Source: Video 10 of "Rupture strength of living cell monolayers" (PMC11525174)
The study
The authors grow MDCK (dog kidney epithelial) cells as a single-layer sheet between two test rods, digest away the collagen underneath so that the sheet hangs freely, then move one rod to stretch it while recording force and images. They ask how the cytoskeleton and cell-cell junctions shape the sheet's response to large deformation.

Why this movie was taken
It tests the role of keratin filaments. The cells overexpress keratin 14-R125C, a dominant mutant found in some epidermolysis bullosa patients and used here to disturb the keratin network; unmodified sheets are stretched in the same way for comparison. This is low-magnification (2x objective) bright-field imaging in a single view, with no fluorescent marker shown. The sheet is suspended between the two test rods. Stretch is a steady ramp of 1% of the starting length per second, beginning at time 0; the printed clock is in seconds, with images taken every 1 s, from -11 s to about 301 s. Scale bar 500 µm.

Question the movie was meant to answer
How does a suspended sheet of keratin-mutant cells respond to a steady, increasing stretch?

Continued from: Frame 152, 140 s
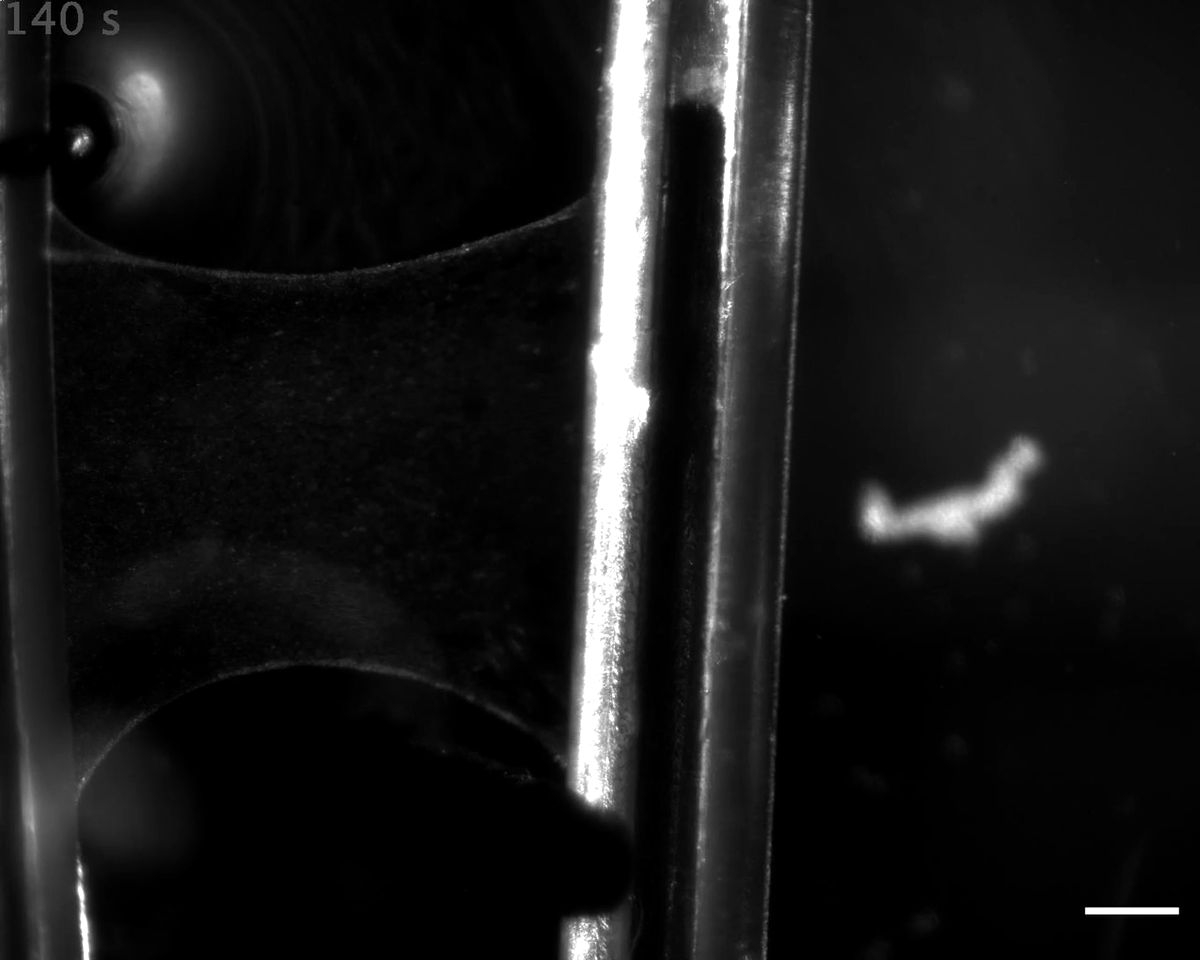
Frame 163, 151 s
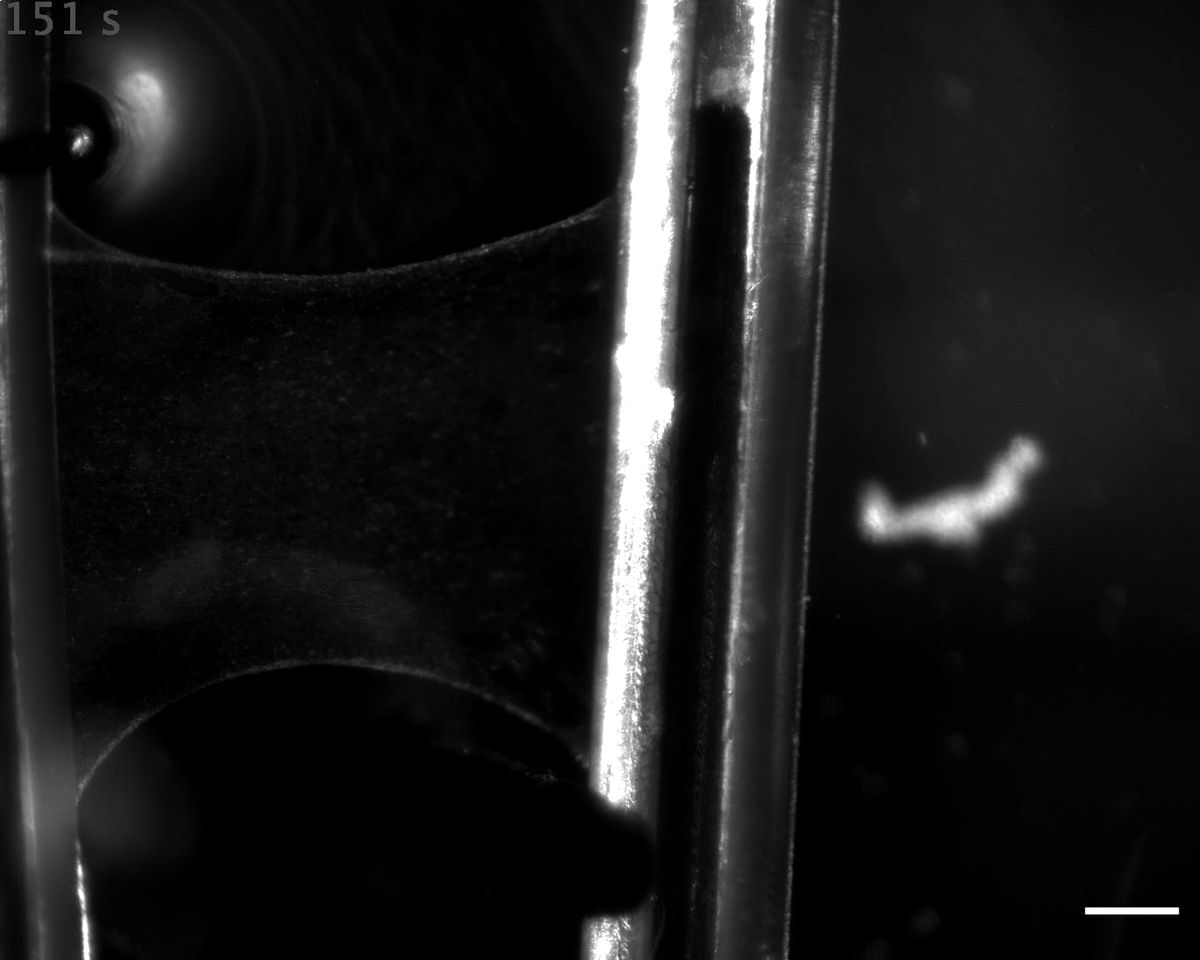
The mutant sheet is still lengthening evenly with the rod, from about 2.88 to 3.0 mm, or roughly 140% strain, and has not changed its mode of response. Both free margins run unbroken to the same anchorages, and no tear opens between them. The waist remains close to 2.1 mm, so the sheet must cover nearly 5% more area in 11 s, probably mostly by cells unfolding stored membrane and thinning further.

That deformation is not shared equally. Specks in the tissue can be followed, and they place the central cells at just over twice their starting length, while the outermost roughly 0.2 mm of the original sheet, beside the moving rod, has been drawn out to about three times. A little tissue also still emerges at the fixed rod. Cells beside the moving rod may be softer, thinner or under concentrated stress at their anchorage; the movie does not tell these apart.

Illumination is steady here, so the smooth advance is a fair reading of cohesion. Whether residual keratin or actomyosin with cadherin junctions carries the load still cannot be told without force.

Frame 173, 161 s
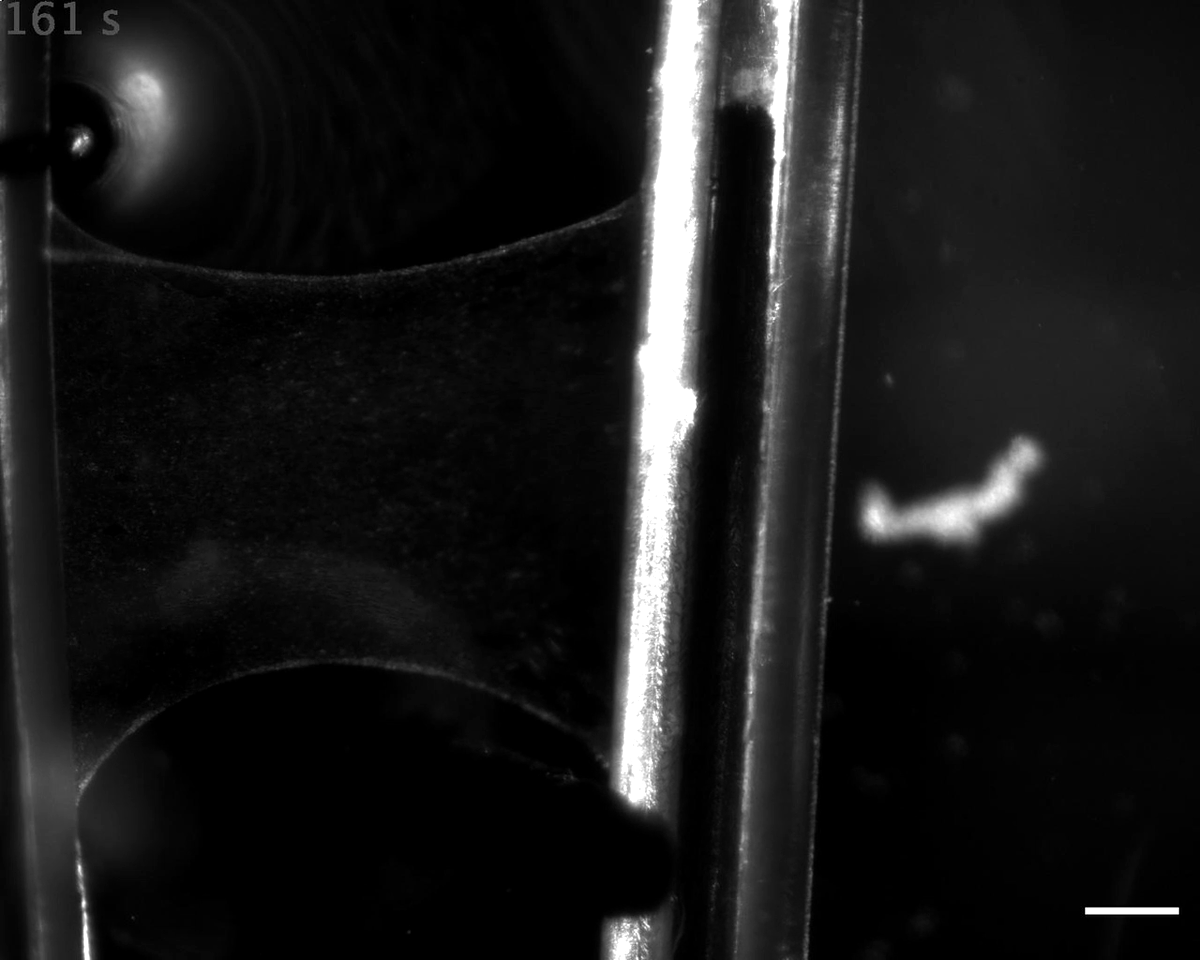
The mutant sheet does not visibly change its response: it keeps extending as one tissue, from about 3.0 to 3.1 mm, roughly 150% strain. The rod advances evenly, and neither margin recoils or peels from its anchorage, so no junction break has grown into a visible tear. The waist stays near 2.1 mm. If volume is conserved, central cells, stretched to a little over twice their length, now probably average about 45% of their starting height; cells in the more extended band beside the moving rod are probably thinner still.

Both margins keep smooth arcs, which suggests their edge tension still balances the inward pull of the sheet.

At strains where keratin is expected to matter in normal MDCK sheets, the disturbed network has not yet cost the tissue its cohesion. Any loss of stiffening would appear in force, not in this imposed length.

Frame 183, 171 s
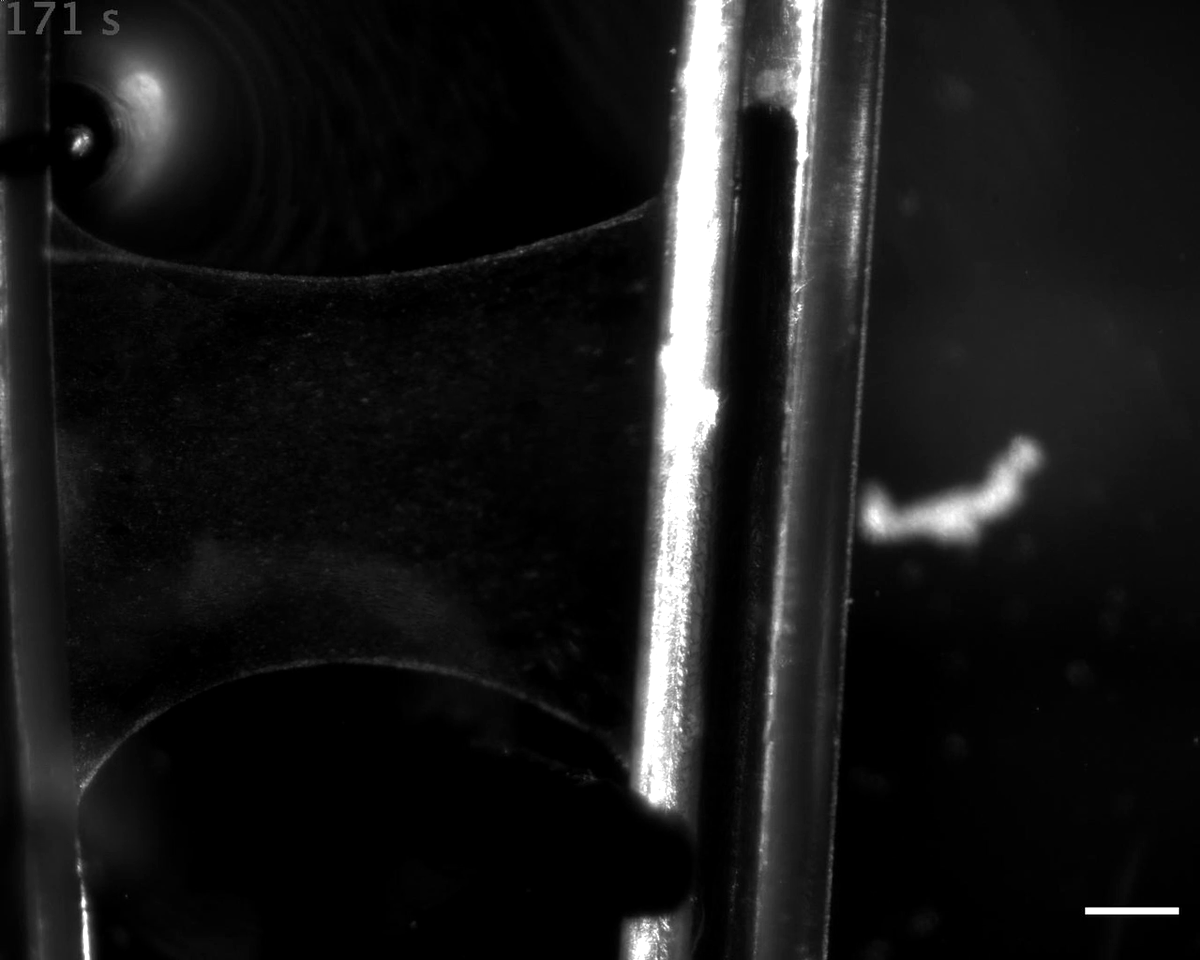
The mutant sheet keeps yielding as one tissue, with no change in its mode of response. It lengthens from about 3.1 to 3.2 mm, roughly 160% strain, while the waist stays near 2.1 mm. Both margins remain continuous and anchored, without a visible tear or recoil, so any junction failure is still too small or too isolated to spread across the sheet.

The ramp is fixed to the starting length, so each second now adds only about 0.4% of the sheet's current length, and the central cells, which stretch less than the band beside the moving rod, gain nearer 0.3%. They are thus being deformed more slowly, relative to their present size, than at the start. That could give actin turnover and myosin activity slightly more time to relax stress, helping cadherin junctions hold even though total deformation keeps rising. This is a guess: neither force nor cytoskeletal remodelling is visible, and residual keratin could also be sharing the load.

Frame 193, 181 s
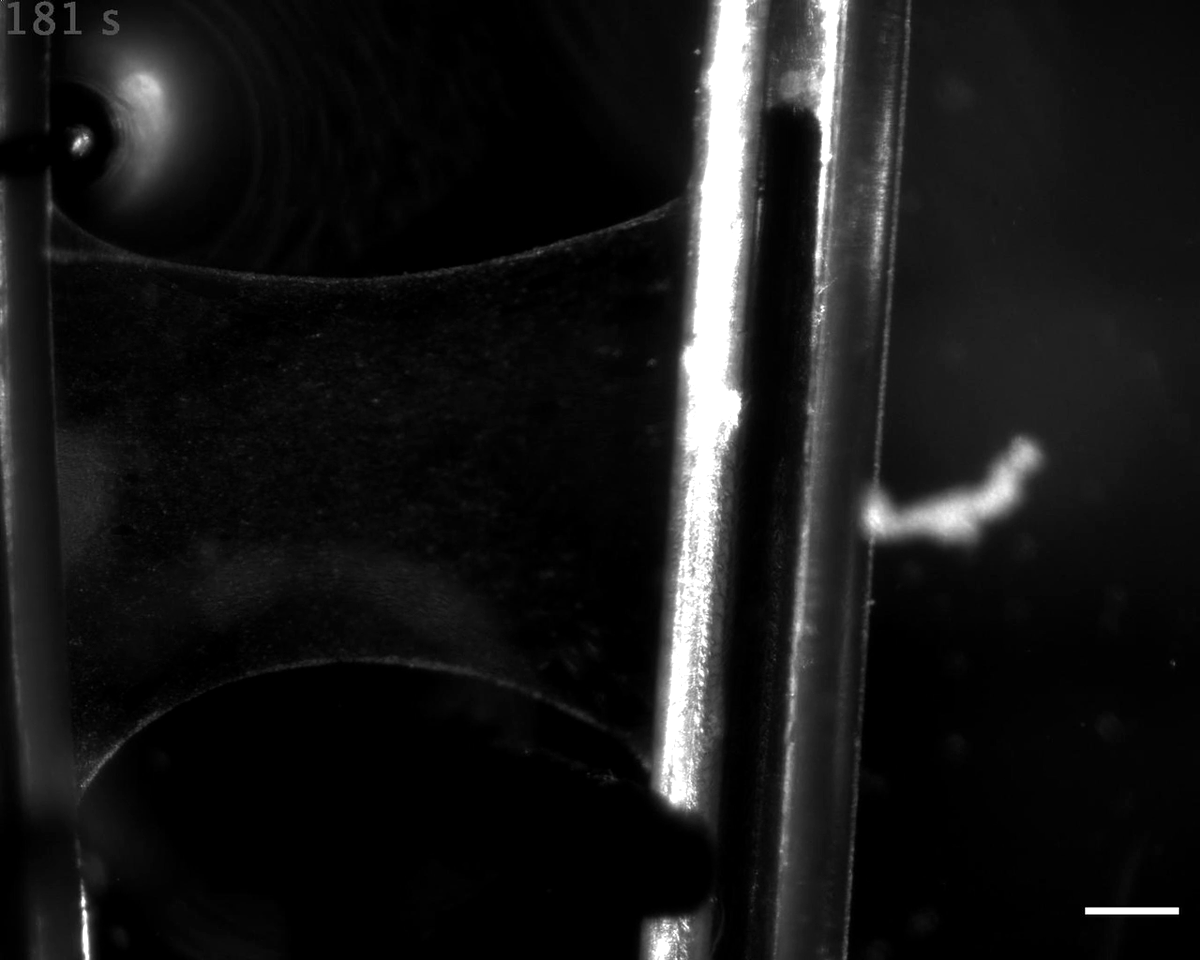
The keratin-mutant sheet keeps its mode of response: it still extends as one tissue, from about 3.2 to 3.33 mm, or roughly 165-170% strain, advancing evenly at the ramp rate. Both free margins run unbroken from rod to rod, and their ends on the moving rod travel with it, so the cells there are not visibly slipping or peeling under a load that should be concentrated at these anchorages.

The waist holds near 2.05 mm and the sheet shows no resolvable folds, so the cells are still paying for length mainly with in-plane area; if volume is conserved, the average height in the sheet's centre is now about 45% of the original, and less in the band beside the moving rod. Three minutes is too short for division to supply that area. The lack of a tear means that any junctions breaking under load have not grown into a crack visible at this scale. Which cytoskeletal network carries that load remains unresolved.

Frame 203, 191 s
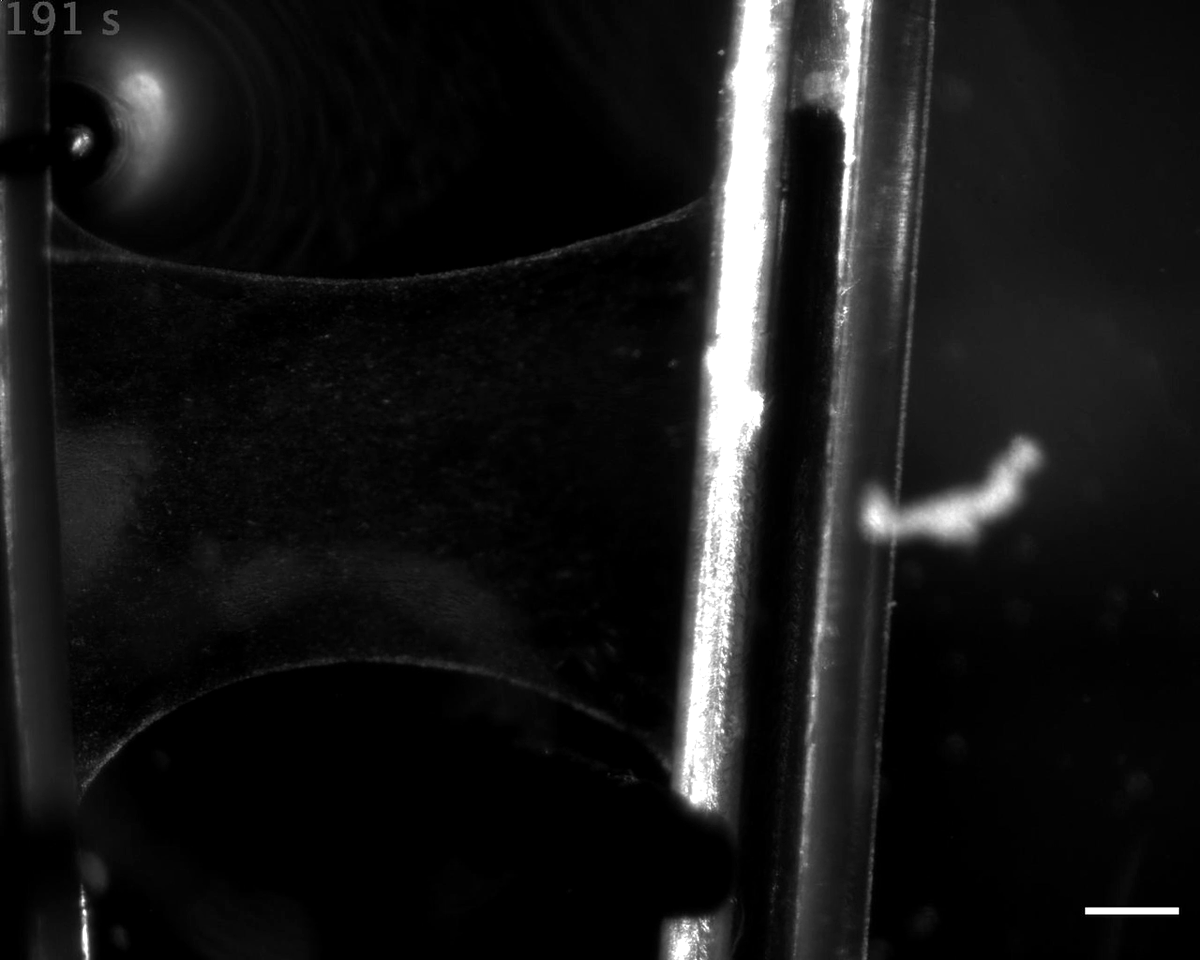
The keratin-mutant sheet shows no change in its mode of response: it extends as one tissue from about 3.35 to 3.45 mm, close to 180% strain, while its waist stays near 2.0 mm. Both free margins remain continuous arcs without recoil, so any junctions breaking under this load have not joined into a visible tear. The patch of stronger scatter beside the fixed rod advances about as fast as the moving rod, several times faster than the cells it overlies. It is therefore light from outside the sheet, not cells thickening or stress gathering there.

Those cells still creep away from the fixed rod's edge at between 1 and 2 µm per second, so a small part of the added length continues to come from tissue emerging there. At the other end the band beside the moving rod keeps up with the rod while stretching to about 3.5 times, against 2.3 times in the centre. Cells there probably still hold the rod and each other, although softening or microscopic damage remains possible without force or junction markers.

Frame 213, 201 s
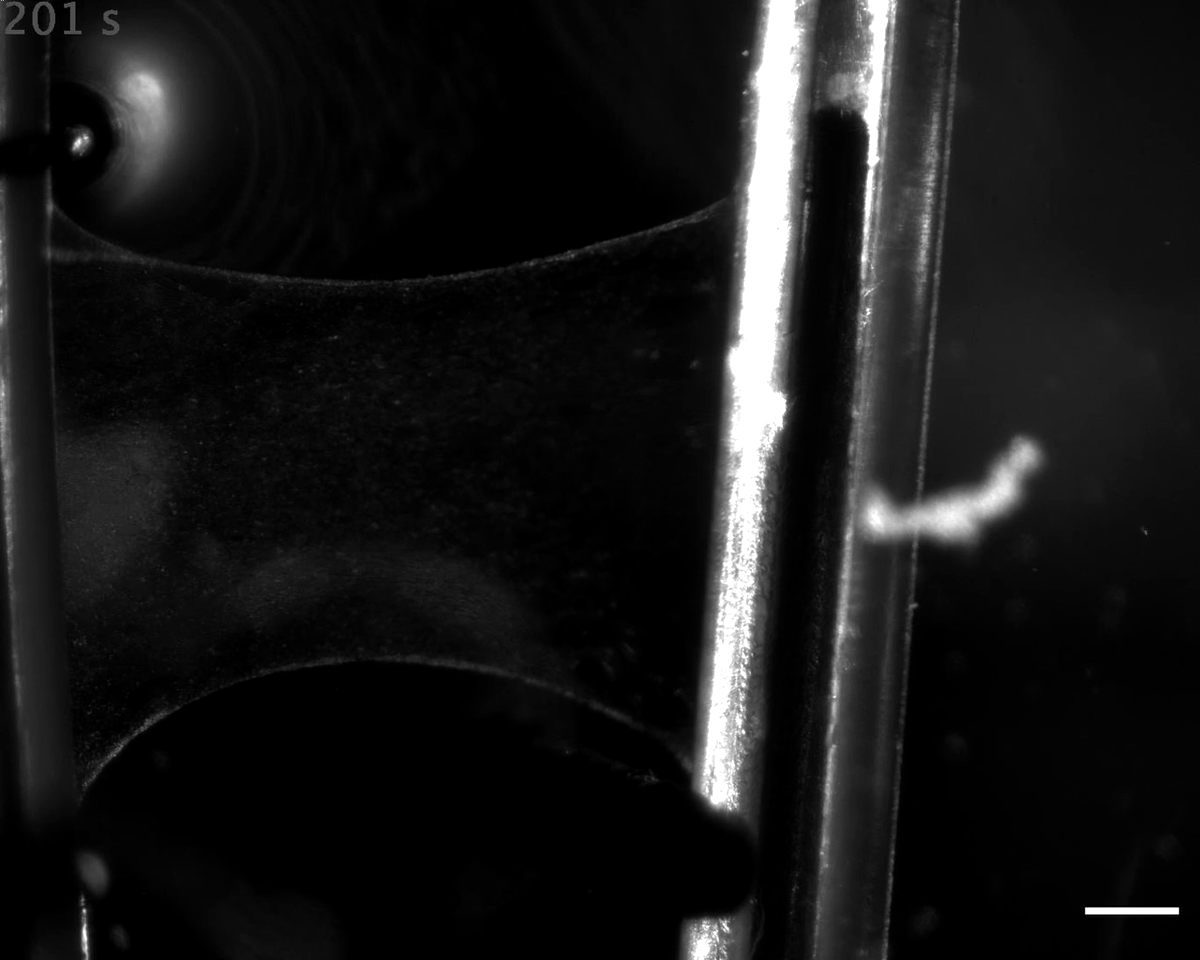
The mutant sheet is still extending as one tissue, from about 3.45 to 3.58 mm (close to 190% strain), with no change in its mode of response. Both margins stay continuous without recoil and the waist holds near 2.0 mm, so any broken junctions have not merged into a visible tear.

The added length is still shared unequally. The outermost roughly 0.2 mm of the original sheet, beside the moving rod, takes up about a quarter of this interval's advance and is now drawn out some 3.7 times, against 2.4 times in the centre. Stress concentrated at the anchorage or locally weaker cells could both cause this. The faint specks that keep pace with the rod near the lower margin do not spread apart as this tissue does, so they probably lie outside the sheet and say nothing about attachment.

At constant volume, central cells would be thinned to roughly 40% of their starting height, and cells beside the moving rod probably more. Disturbed keratin has not prevented this extension, but any lost stiffness remains hidden without force.

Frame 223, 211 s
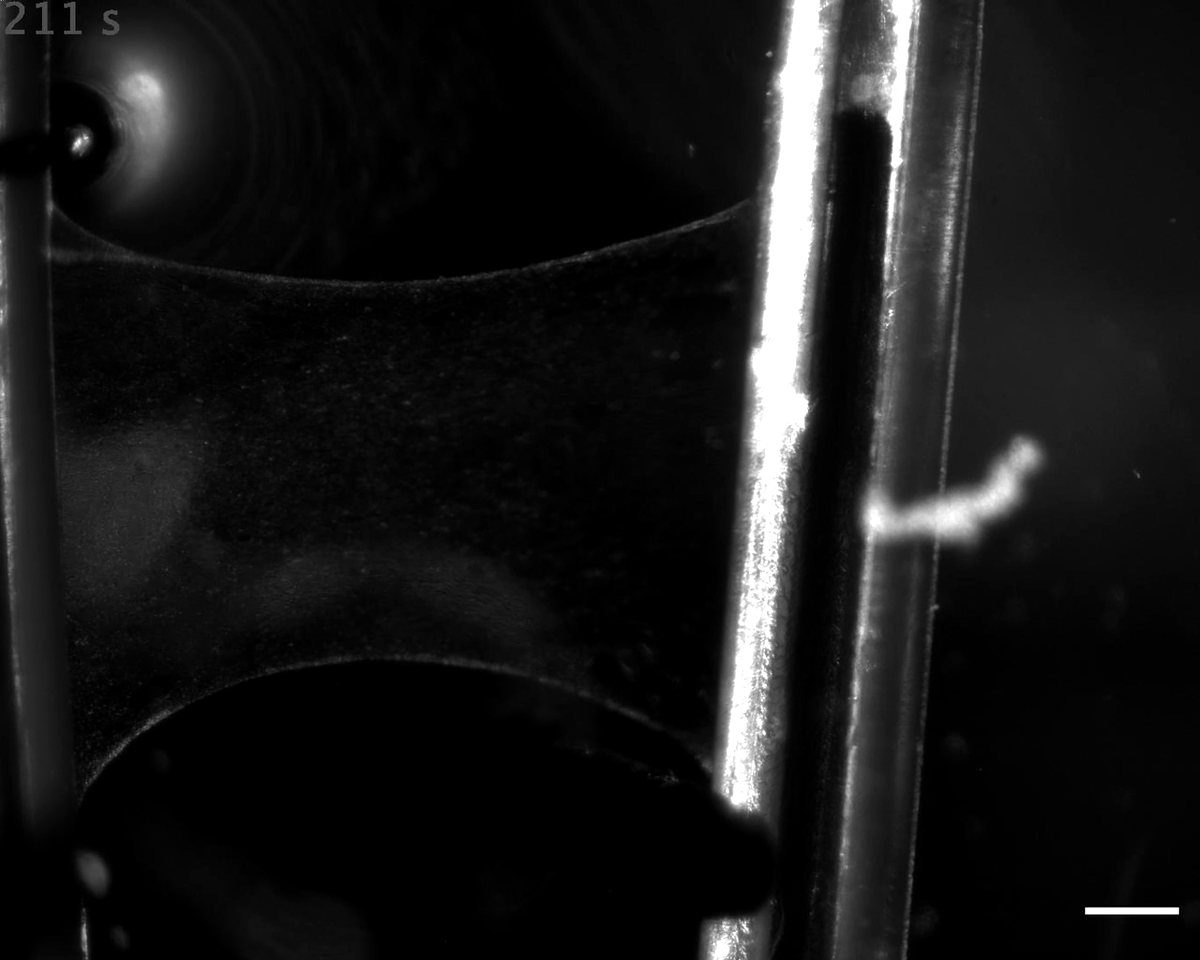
The keratin-mutant sheet now spans about three times its starting length as a continuous tissue, going from about 3.58 to 3.7 mm, roughly 200% strain. Both free margins hold their arcs without recoil, and no visible tear has begun. The central cells themselves have reached about 2.5 times their length; the band beside the moving rod, close to four times, makes up much of the difference.

Although the waist barely changes in this interval, it has crept from about 2.1 mm in mid-ramp to about 2.0 mm. Early on, drawing the curved margins straighter offset narrowing; now the sheet's inward pull may be slightly ahead, so the cells are probably contracting a little across the stretch as they lengthen along it. This remains minor: most of the extension still requires more in-plane area, and probably thinner cells.

Cell-cell links therefore survive at strains where intact keratin is expected to carry much of the load. Residual filaments could be helping: in keratinocytes carrying the related K14-R125P mutation, keratin networks tolerated large uniaxial strain (PMC3283645). Any lost stiffness remains hidden without force.

